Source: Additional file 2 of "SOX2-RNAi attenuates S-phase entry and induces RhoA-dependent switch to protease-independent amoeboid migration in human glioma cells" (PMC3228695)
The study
The authors use retroviral vectors encoding short hairpin RNAs to knock down the transcription factor SOX2 in the human glioma cell lines U343-MG and U373-MG, and test what this does to proliferation, cell shape, adhesion and migration.

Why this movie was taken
It is part of the live imaging used to follow the shape and behaviour of knockdown cells over time. It shows cultured U343-MG cells in a single panel. According to the methods and text, imaging started five days after transduction with a vector encoding the hairpin shSOX2 #2378 and EGFP. Green is EGFP, which marks transduced cells; it does not report SOX2 or a particular structure. Cells were kept at 37°C and 5% CO2 on an inverted microscope. No drug treatment is mentioned for this movie, and no control cells are shown in it. The printed clock (bottom right) runs from 0 to about 1 h 50 min; the last digits are hard to read. The methods give 5 or 10 min between images, which does not fit well with the clock and the number of distinct frames, so the interval is unsure. No scale bar is visible.

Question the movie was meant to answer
Do the shape, outline and position of SOX2-knockdown glioma cells change over time, and if so how?

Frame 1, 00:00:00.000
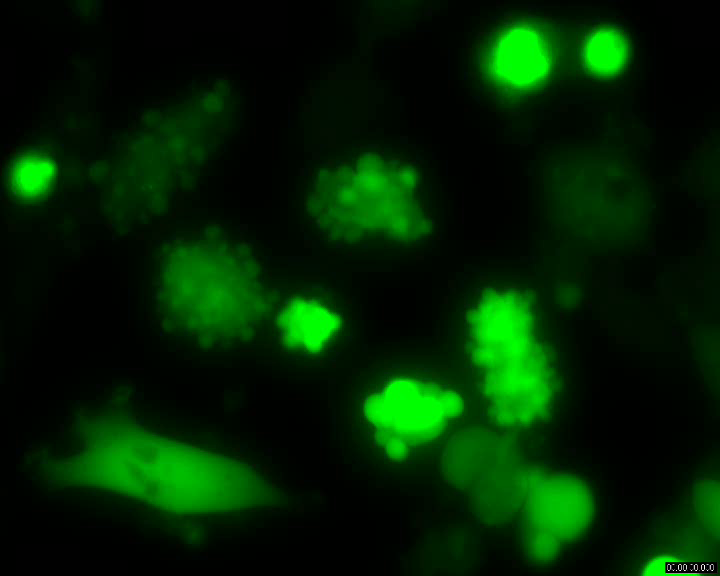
These are human glioma cells that normally hold themselves flat: integrin adhesions grip the substrate while an actomyosin cortex, tethered to the plasma membrane, resists internal pressure. Five days after transduction, the hairpin should have lowered SOX2, and with it the gene expression SOX2 controls. The movie asks whether cell shape and position then remain stable. EGFP diffuses through the cytoplasm and so fills out each transduced cell's outline, including any bleb open to the cytoplasm; it does not report how much SOX2 is left.

The population is already far from uniformly spread. One cell remains elongated with tapered ends, so it is probably still well attached. Several others, including the elongated pair or single lobed cell near the centre, are studded with small round protrusions that look like blebs, which form where membrane lifts off the cortex and cytoplasm is pushed in. A compact neighbour carries fewer, larger ones, and other cells are smooth spheres, some small and intense. Rounding thickens a cell and can itself raise its signal, so intensity is not simply expression.

Blebbing could reflect high contractility with weakened adhesion, amoeboid-like behaviour, or apoptosis; one frame cannot separate these. Blebs that retract would argue for live cortical activity, whereas shrinkage and fragmentation would favour death. Without controls here, the link to SOX2 stays inferential.

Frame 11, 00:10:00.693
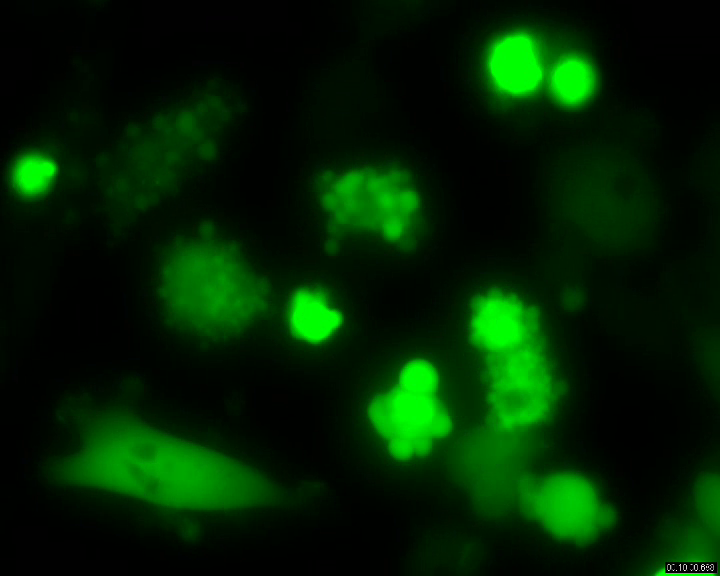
Over these ten minutes the rounded cells keep remodelling their surfaces, while the well-spread elongated cell holds its body shape, so the instability is specific to some cells rather than a disturbance of the whole dish. The compact cell with large blebs now carries a big sphere on a narrow neck, and the smooth cell near it has lost its lower bulge and gained bulges on its sides. Probably actomyosin pressure pushes cytoplasm out wherever the cortex is weak, then a rebuilt cortex pulls it back. In other cells a bleb cycle takes a minute or two, so this gap may hide several cycles.

The smaller of two smooth spheres has shifted almost against its larger neighbour, more likely loosely attached drift than crawling.

Retained EGFP suggests largely intact membranes. My earlier test needs qualifying: early apoptotic cells also extend and retract blebs through ROCK-driven contraction, so turnover alone does not exclude death.

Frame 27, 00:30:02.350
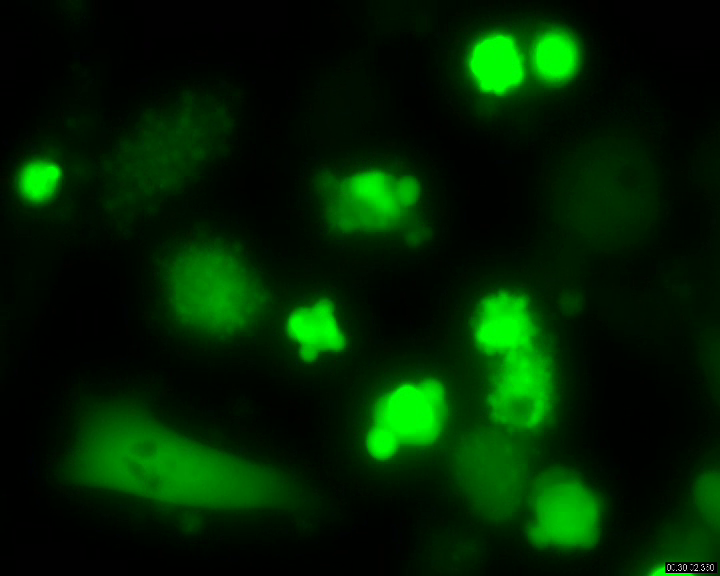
The blebbing cells keep reshaping without going anywhere, which fits a contractile cortex on a poorly anchored body better than productive amoeboid migration. The compact cell no longer has its large necked sphere at 20 minutes and already carries another on its opposite side, which sits at a new place by 30 minutes. No freed sphere lies nearby, so the first was probably reabsorbed, though detachment out of view remains possible. The small neighbouring cell becomes compact, then puts out several new knobs.

The blebbed cell in the upper centre goes from many small blebs to fewer, larger ones, then to a brighter central mass with one prominent bleb. Its cytoplasm has probably gathered as cortical contraction thickened the body, although focus may add to the change.

The two spheres separate and close again, supporting passive drift. The elongated cell stays spread, but the ragged fringe at one end draws in by a few percent of its length, so adhesions there are probably already giving way; slight loss of focus also hides its thinnest margins. No cell clearly fragments, but early apoptosis remains possible.

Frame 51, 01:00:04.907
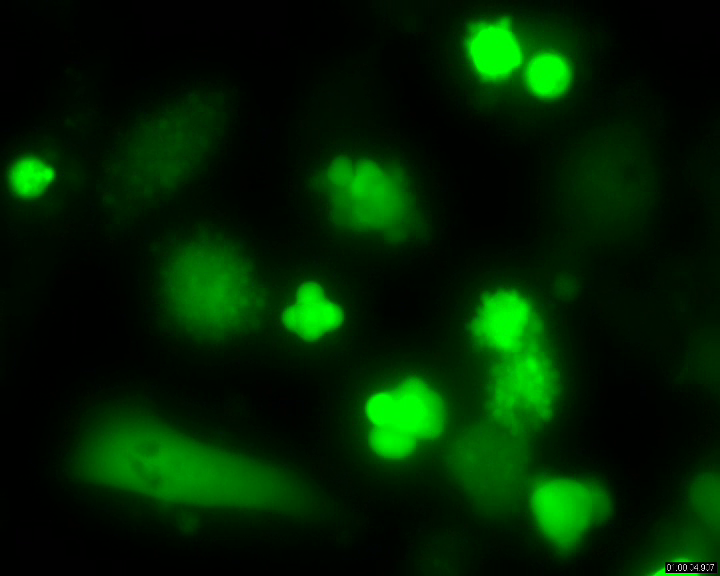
The rounded cells can still reverse their shape changes, so their cortex is probably contracting and rebuilding rather than failing in one direction. The small cell near the centre shows this best: its knobs withdraw until it is a round body with one low knob at 50 minutes, then it pushes out four broad lobes by 60. The compact cell beside it places its large blebs at new sites in each image, probably wherever membrane tethering is locally weakest. At ten-minute sampling, single bleb lifetimes cannot be timed.

The upper-central cell corrects my last note: its bright gathered mass spreads out again as blebs relocate, so that was a passing state, not lasting condensation. The larger sphere is no longer smooth and now carries fine blebs, while its smooth partner swings around it, consistent with weak anchorage.

Blebbing without obvious fragmentation for an hour weakens the case for rapid apoptosis, but slow death remains possible. The elongated cell is still spread, although its ragged end keeps drawing in slowly, so the cells' responses remain uneven.

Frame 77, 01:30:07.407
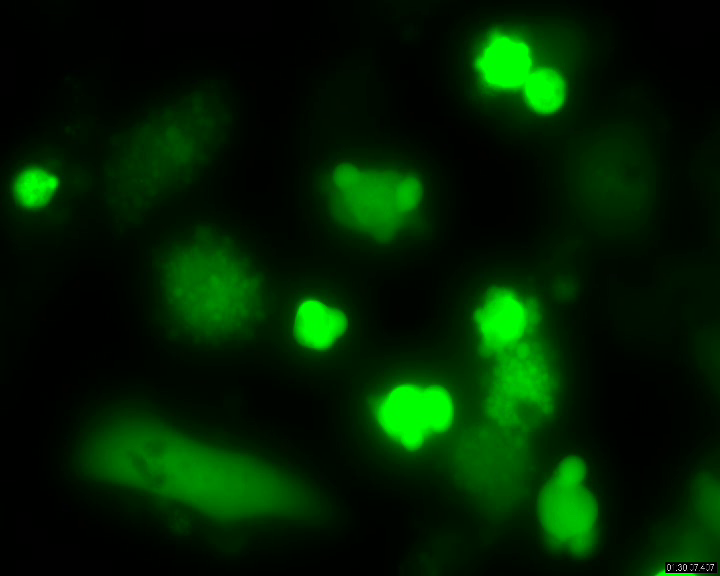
The blebbing cells still have no stable front, which probably explains why so much shape change produces so little travel: bleb-driven migration in other cells needs blebs kept on one side and some grip. The upper-central cell shows this well. Its blebs move from one flank to the other by 70 minutes, give way to one broad dome by 80, then appear at two opposite corners by 90, while its body stays put. The cell at lower right also switches its bulge from side to side, sprouts several small blebs, then narrows, with a necked bleb at one end and a smaller one at the other.

The studded pair or lobed cell keeps mostly fine blebs, whereas the compact cell keeps making large ones. This probably reflects differences in cortical tension or membrane tethering.

The elongated cell stays spread, although its lower margin now bows out slightly. Continued reversal without clear fragmentation further weakens rapid apoptosis but cannot exclude slow death.

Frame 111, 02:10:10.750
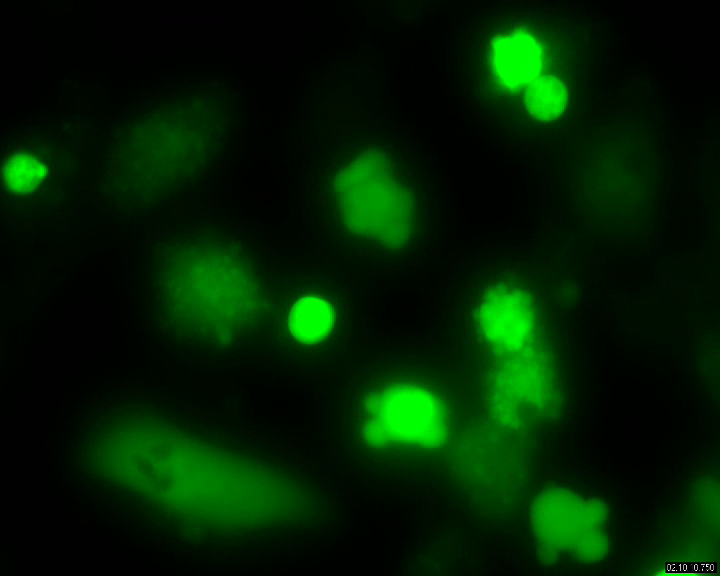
The cortex of the small central cell returns to a near-perfect sphere: it is almost round at 100 minutes, grows lobes again by 120, and has lost them all by 130. Its smooth outline suggests that this cell can still rebuild an even, contractile cortex around its cytoplasm, and it has kept its EGFP throughout.

Its neighbours are in other phases, so the blebbing is probably controlled within each cell. The compact cell goes from two broad arms at 110 minutes to one lower bleb at 120, then several smaller ones on both sides. The lower-right cell rounds up at 120 and sprouts broad lobes again by 130.

The small, isolated cell at the far left has edged outward with its knob trailing, but by less than a fifth of its diameter, which is within its usual wobble, so loose anchorage explains it better than migration. The elongated cell stays spread, yet its once-ragged end continues to retract and the whole cell is slowly shortening. No cell clearly fragments, though slow death remains possible.

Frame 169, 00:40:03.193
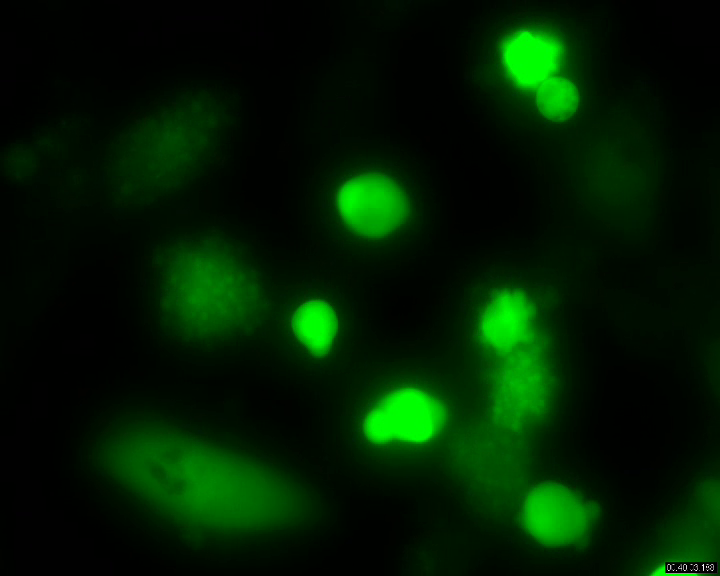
The small cell at the far left loses almost all its EGFP signal in the last ten minutes, a roughly sevenfold fall that leaves a faint disc of about its own size, while its neighbours stay sharp. Its membrane probably ruptured and released the EGFP; lifting off the dish is the main alternative. If it lysed, this is the first likely death here. It had drifted about half its diameter since the start and dimmed somewhat, so that drift looks less like migration and slow death becomes more plausible for the other rounded cells.

The surviving cells keep cycling. The small central cell pushes out a knob, returns to a sphere and pushes one out again. The upper-central cell moves blebs around its margin, then withdraws them into a smooth, brighter round body, probably by cortical contraction; its earlier gathering reversed, so this need not be dying. The elongated cell stays spread but goes on shortening slowly.

The clock restarts after 02:30, but shapes nearly match across the restart, so the gap was probably short.

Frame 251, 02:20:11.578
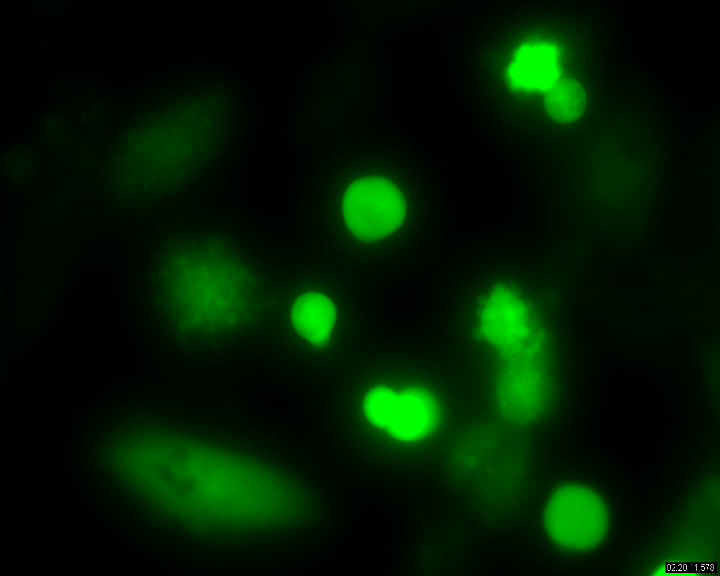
Two of the rounded cells have stopped making large blebs, as if their cortex now balances internal pressure evenly. The upper-central cell bulges clearly until about 01:10, makes shallower bulges at changing sites until about 01:50, and is close to a smooth sphere from 02:00 to 02:20. The lower-right cell shifts small blebs around its margin until it too is smooth at 02:20. Both retain EGFP, so gross membrane rupture is unlikely. Restored membrane–cortex attachment or lower contractility could explain the calm, but so could falling ATP in a failing cell; neither cell re-spreads.

The compact cell still contracts actively: it is almost smooth at 01:10, then mostly makes one large bleb at a time, at changing sites. The small central cell also pauses, then restarts with a new knob. The larger upper-right cell becomes more angular and spiky, possibly through shrinkage.

The far-left cell never regains its signal, and its faint disc stays close to where the cell sat for well over an hour, which favours an emptied cell over one that floated away. The elongated cell remains spread while its retreating end draws in a little further, so the responses stay uneven.

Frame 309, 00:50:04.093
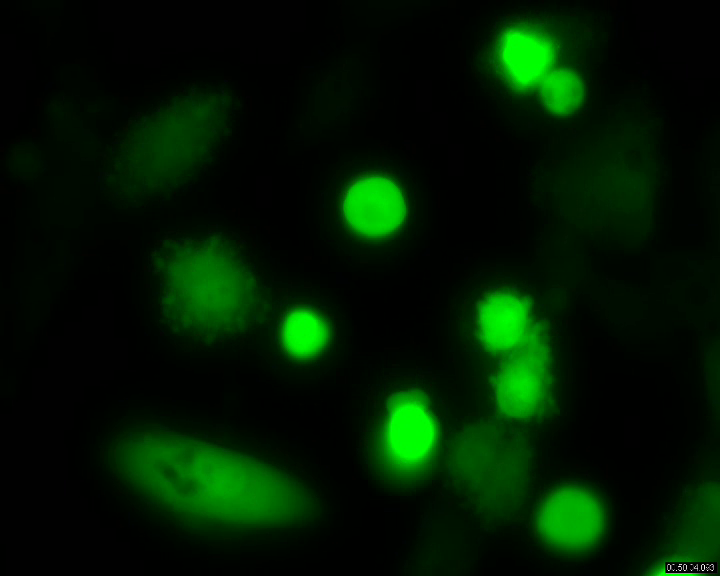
The lower-right cell's cortex is still active, so I was too quick to call it calm: it pushes small bulges out along one side, smooths at 00:20, bulges below at 00:30 and is nearly smooth again by 00:50. The upper-central cell does stay spherical and keeps its EGFP, so its quiet state is lasting, though recovery and slow energy failure still look alike.

The compact cell moves its large bleb around the body. From 00:20 its protrusions look paler than the body, probably because they are thinner or lie above or below the focal plane; a narrowed connection is less certain. The small central cell withdraws its knob, makes small ones at 00:20 and 00:40 and rounds up again.

The studded structure resolves into two rounded bodies covered in fine blebs, favouring a pair of cells that are compacting, although sharper focus contributes. The upper-right cell loses many spikes, so its roughness was at least partly reversible. The elongated cell is still spread but is now about 15% shorter than at the start, almost all of it lost from one end, so its hold there has been weakening for hours. No further cell clearly lyses.

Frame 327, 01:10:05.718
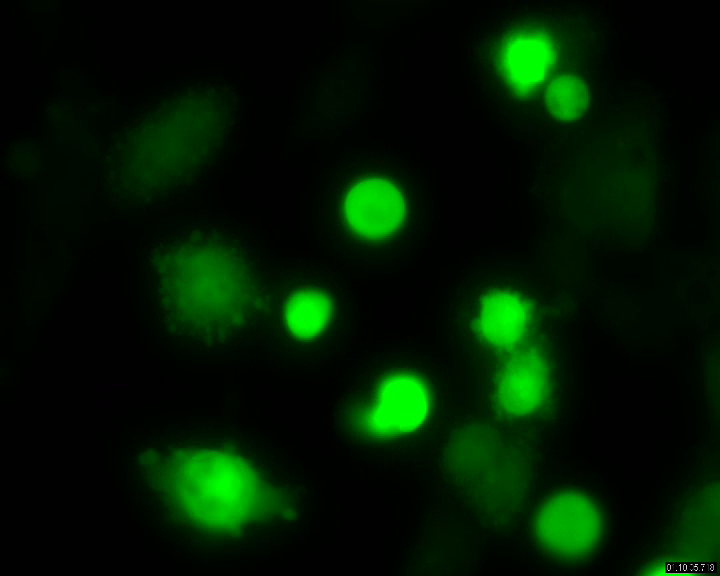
The elongated cell gives up its spread shape, so its slow retraction over the previous hours ends in abrupt rounding. The end that was already retreating pulls in by about a tenth of the cell's length by 01:00; then within ten minutes the cytoplasm gathers into a thick, rounded body, with small blebs at both tips and along its margin. Probably its remaining adhesions weaken or actomyosin tension overcomes them, so the cell retracts and the now unsupported membrane blebs. The brighter EGFP fits thickening, not new expression, because the cell's summed signal hardly changes. Apoptotic contraction, where caspases activate ROCK1, would look like this; so would simple detachment. Mitotic rounding is possible, but the irregular outline and blebbed ends fit it less well.

My contrast between stable and unstable cells therefore needs revising: some differences may reflect when each cell rounds, and the others may have arrived the same way.

The compact cell loses its paler upper protrusions and bulges on the opposite side. The lower-right cell smooths again after a tiny bump, and the upper-central sphere stays unchanged.

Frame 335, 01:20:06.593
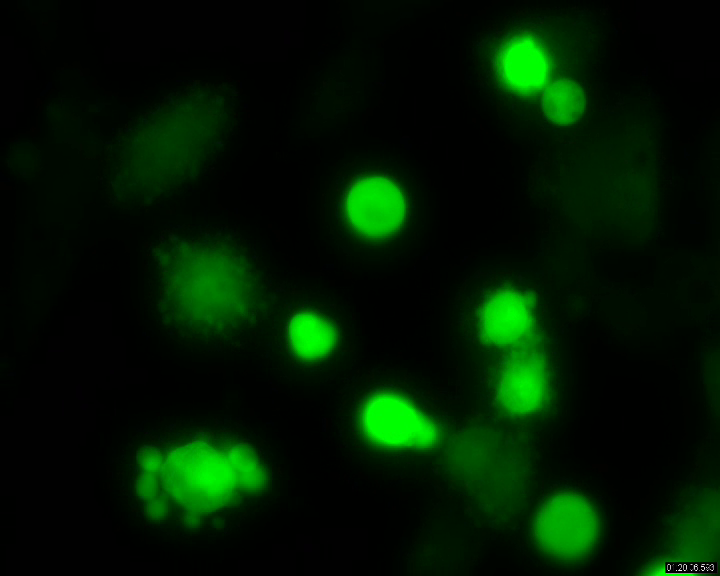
The formerly elongated cell has gone from retracting to full blebbing: within ten minutes its tapered ends are gone and large round blebs crowd both sides of a compact body, with smaller ones below. Contraction probably raises pressure inside, and cytoplasm escapes most easily where the ends pulled in, leaving slack membrane with little cortex beneath it. The right-hand end draws in while the left margin hardly moves, so the left side may still have some grip. EGFP fills the blebs, so they are or recently were open to the cytoplasm. Some look almost separate, but narrow necks could be hidden. I see no cleavage furrow, so division has little support; apoptotic contraction and detachment with live blebbing both remain possible.

This makes it likelier that the other blebbing cells also began spread. The compact cell again swaps its bulge to the opposite side, and the small central cell drifts toward it, blunt-cornered. The upper-central and lower-right spheres stay smooth.

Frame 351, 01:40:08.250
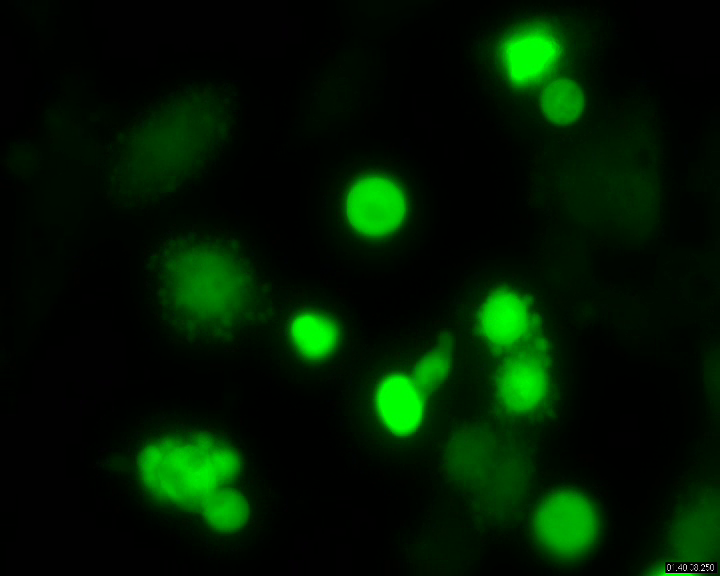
The formerly elongated cell keeps redistributing its blebs while its body draws in. By 01:30 the separate-looking spheres on its flanks sit tight against a blocky mass, and by 01:40 the right side has pulled inward, the body is crowded with lobes and one large sphere stands out below. Most of the earlier blebs were therefore probably still connected and were reabsorbed, which fits continued actomyosin contraction. A faint patch beyond its left margin could be a retraction remnant, a thin bleb or shed material. The cell has not re-spread, so apoptosis and detachment with live blebbing both remain possible.

The compact cell has a long, pinched, paler protrusion on one side at 01:30 and on the opposite side at 01:40. It may have withdrawn one and extruded another, or the poorly anchored cell may have swung round; narrow necks could limit EGFP exchange, but thinness also explains the dimness.

The upper-right cell turns spiky, then angular again. The two smooth spheres remain quiet and keep their EGFP.

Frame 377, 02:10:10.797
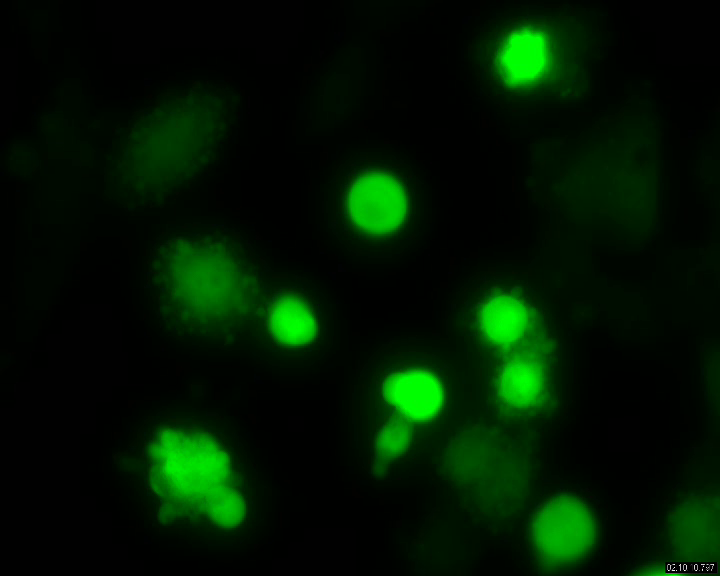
The smooth sphere beside the upper-right cell probably lyses: it keeps its EGFP until 02:00, and by 02:10 only faint haze and specks remain where it sat. Abrupt loss with residue fits membrane rupture better than floating away, though detachment remains possible. If so, this is the second likely lysis, and a smooth, quiet outline does not mean recovery, which leaves the upper-central sphere's fate open.

The formerly elongated cell divides its coarse lobes into many finer ones while keeping one large bleb, approaching the studded pair's texture. Its contracting cortex is probably confining new blebs to smaller patches; it shows no re-spreading.

I now favour swinging over re-extrusion for the compact cell: its pale, tapered appendage looks the same at 01:40, 02:00 and 02:10 on different sides, so it is probably a persistent, narrow-necked extension. A fresh bleb beside it shows that the cortex remains active. The small central cell shifts toward its studded neighbour, probably by drift.

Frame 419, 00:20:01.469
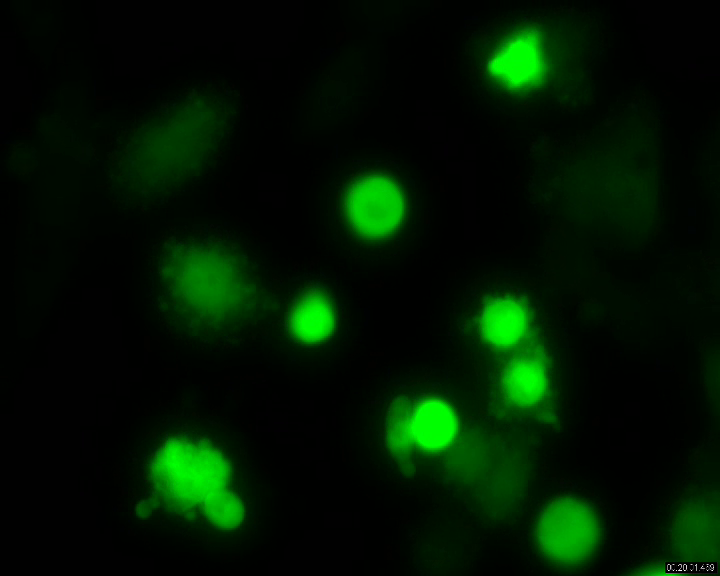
The compact cell withdraws its side bleb by 02:30 and becomes a smooth sphere, so its cortex can still pull cytoplasm back in. Its pale, narrow extension survives almost unchanged, unlike an ordinary bleb that swells and retracts. The sphere then drops alongside it within ten minutes while the extension's far tip moves little. This supports swinging and corrects one detail: the body now does most of the moving, perhaps around a weakly held tip, although passive settling could look similar.

The formerly elongated cell draws its many fine lobes into a more compact mass but keeps its large bleb, while a small sphere stands out on the other side, joined thinly if at all. A bleb on a hidden neck and early shedding both remain possible.

The small central cell elongates, then rounds again as it wanders away and partly back, again favouring drift. No further cell clearly lyses, and none re-spreads. The clock restarts again after 02:30, but matching shapes imply a short gap.

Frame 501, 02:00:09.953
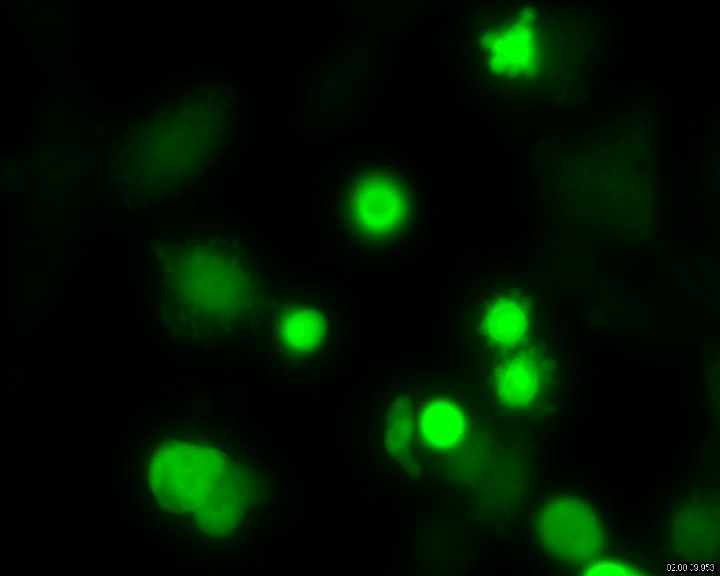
The formerly elongated cell changes from fine blebbing to broad swelling. Its small lobes persist until about 01:10 and flatten by 01:20; by 01:30 it has pushed out a new knob on a narrow neck, which becomes a paler flap at 01:40. By 02:00 only a few smooth, rounded masses remain. The cortex can still expel cytoplasm but is probably no longer pinching the membrane into small domains, so blebs fuse or inflate. Falling ATP and osmotic swelling, as in late apoptosis, would do this; a live cell relaxing its contractility remains possible. It keeps its EGFP, so it has not openly lysed, and the small satellite sphere is no longer distinguishable.

The compact cell bulges toward its pale extension at 00:30 and 00:40, then rounds up. It still touches the extension at 01:10, and a narrow, dimmer gap opens only by about 02:00, while the extension keeps its place and its EGFP. My swinging-extension reading is therefore weakened, although a tether could be hidden in that gap; a resealed fragment or an originally separate body is possible.

The upper-central sphere blurs and a sharp ring appears at its centre, so something nearer the focal plane may lie against it. The upper-right cell grows rounded knobs again, so its cortex remains active. The lower-right sphere becomes oval, and the small central cell again reshapes and wanders.

